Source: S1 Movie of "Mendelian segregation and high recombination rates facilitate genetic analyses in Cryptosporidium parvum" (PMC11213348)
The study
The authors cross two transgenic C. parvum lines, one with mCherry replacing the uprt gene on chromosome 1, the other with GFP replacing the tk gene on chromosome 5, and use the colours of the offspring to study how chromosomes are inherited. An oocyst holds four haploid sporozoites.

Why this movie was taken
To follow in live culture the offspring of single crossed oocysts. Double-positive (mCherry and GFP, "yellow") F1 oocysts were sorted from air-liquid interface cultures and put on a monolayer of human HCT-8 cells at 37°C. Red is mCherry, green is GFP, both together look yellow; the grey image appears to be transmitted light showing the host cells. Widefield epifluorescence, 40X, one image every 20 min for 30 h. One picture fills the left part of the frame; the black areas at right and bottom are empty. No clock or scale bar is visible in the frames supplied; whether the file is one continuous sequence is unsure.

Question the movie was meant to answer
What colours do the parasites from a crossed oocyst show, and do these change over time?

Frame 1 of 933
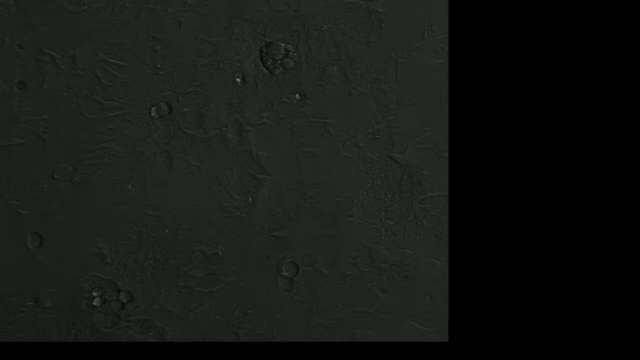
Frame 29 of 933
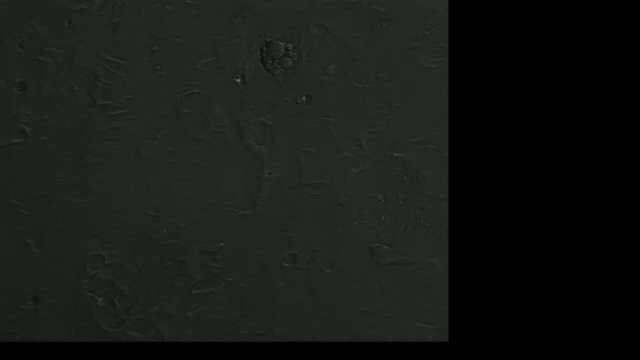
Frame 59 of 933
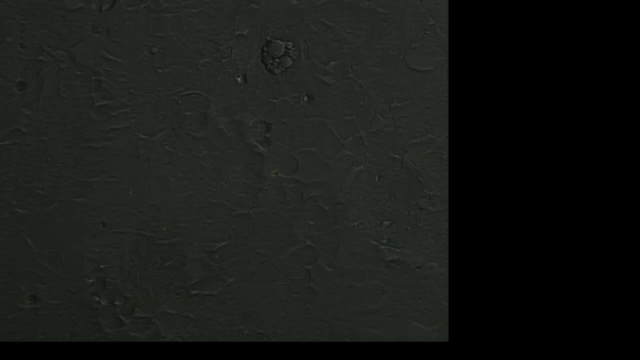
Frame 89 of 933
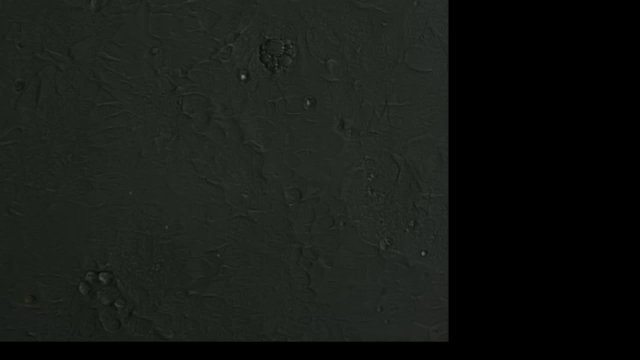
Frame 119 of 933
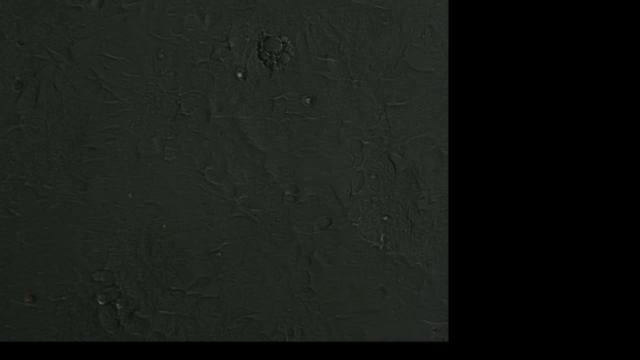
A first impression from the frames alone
Siblings start with both proteins and end as three reporter classes: both, mCherry only, neither. Seen: the three bodies first carry mCherry with some GFP, pale to near neutral by about frames 509-600, then diverge. One rises in both markers, one rises in mCherry without detectable GFP, and one stays without signal. Known: sporozoites are haploid and the markers are on different chromosomes. Inference: the first colour is protein made in the diploid zygote and shared out, and only the late colour reports genotype. Scoring sporozoites or very young parasites by colour would therefore wrongly suggest that the markers do not segregate. Early tints are distorted by video compression.

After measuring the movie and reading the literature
Inherited colour fades before parasites show their own
Three sibling Cryptosporidium parasites followed in one crossed-oocyst movie start out faintly yellow, lose most of that colour, and then become yellow, red or almost colourless, which is what the authors themselves describe and explain in the paper.

A Cryptosporidium oocyst holds four haploid sporozoites. In this cross the red marker is on chromosome 1 and the green on chromosome 5, so siblings can carry both, one or neither. The reader saw three siblings start coloured, fade, and end in three classes, and inferred that the first colour is protein left from the zygote.

The limits come first. There is one movie and one oocyst, no genotyping and no raw channels, so the sequence of colours can be seen but its cause cannot be tested here.

The sequence is there. The file is 32 images, each held about 30 frames, or about ten hours at the stated interval. I measured red and green relative to blue. Against 650-850 other bright spots per image, the three bodies stood out in 14, 15 and 13 of the first 15 images. The two clearest begin balanced yellow, not mainly red, and a fourth yellow body is present in three images and then lost. Colour then falls: the right-hand body is neutral from about frames 450 to 660, the upper-left one near 540-600, and the middle one irregularly, with a return at 569. An unrelated red body also dips at 539, so that image partly reflects imaging, but it keeps its colour in the rest of the trough. Later the upper-left body rises equally in both colours (71 and 78), and the right-hand one in red (60) with green a fifth of that. The middle body grows and rounds up until 809 with at most 1.8 units, a residue slightly above the null in three of four images. It then disappears. At 899 ten coloured spots appear, seven with both colours and three red only, as release of daughters from the two coloured parents would give.

The reader's explanation fits best. The middle sibling has early colour but never brightens, as a parasite with inherited protein and neither gene would. That it failed for another reason is not excluded.

None of this is new. The Results say that young stages look GFP+/mCherry+ because of parentally inherited proteins, which are degraded at 5-10 hpi before inherited genes are expressed at 7.5-13.5 hpi. Fig 2C shows these very parasites, and S2 Fig plots the sequence for five videos, made at a reviewer's request. Clusters were scored at 15-18 hpi, avoiding the error the reader warns of. Four searches found no closer paper.

What remains is a hint that siblings fade at different times. With one oocyst and differences near compression noise, it is not a finding. The observation is right and already reported.

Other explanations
1. Early tint is compression or registration artefact. Against: above the null in 14, 15 and 13 of 15 images. For: hue itself is unreliable. About 3%.
2. Fade is bleaching or focus. For: the control also dips at 539, and a full bleaching test is impossible without raw data. Against: the control holds 6.7-8.8 in the other images of the trough; A and C later brighten under the same imaging. About 5%.
3. B failed or died rather than lacking both markers. For: no genotype; it vanishes two images before A and C are gone. Against: it grows and rounds up to 809. About 10-15% for B alone; this would leave only two late classes shown.
4. C carries late or weak GFP. For: G-B reaches 11. Against: green stays a small share of red, and the red daughters have ratios near 0. About 3%.
5. The bodies come from more than one oocyst. For: hatching was not filmed in this file. Against: four yellow bodies together at the start, and Fig 2C treats them as one oocyst. About 5%.

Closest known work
PMC11213348 (source; opened: passages, all main figures, S1 and S2 Fig): same parasites, same sequence, same explanation; only the frame-by-frame trace is added. It is the only paper opened. Seen as abstracts only, not opened: PMC10862819 (its preprint), PMC6617391 (2019 ALI culture platform), PMC10233709, PMC6477837. Four searches gave no other paper with colour carry-over in a cross as its subject.

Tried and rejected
933 independent time points: rejected, 32 held images. Compression noise as source of the early colour: rejected by the all-spots null. Global bleaching or focus loss as the whole fade: not supported by the control body, though it shares the 539 dip. "Mainly mCherry at first": not supported for A and B. "B wholly without colour late": narrowed, since a residue of about 1.7 remains in 3 of 4 images. Sibling-to-sibling timing as a finding: too close to noise, n = 1.

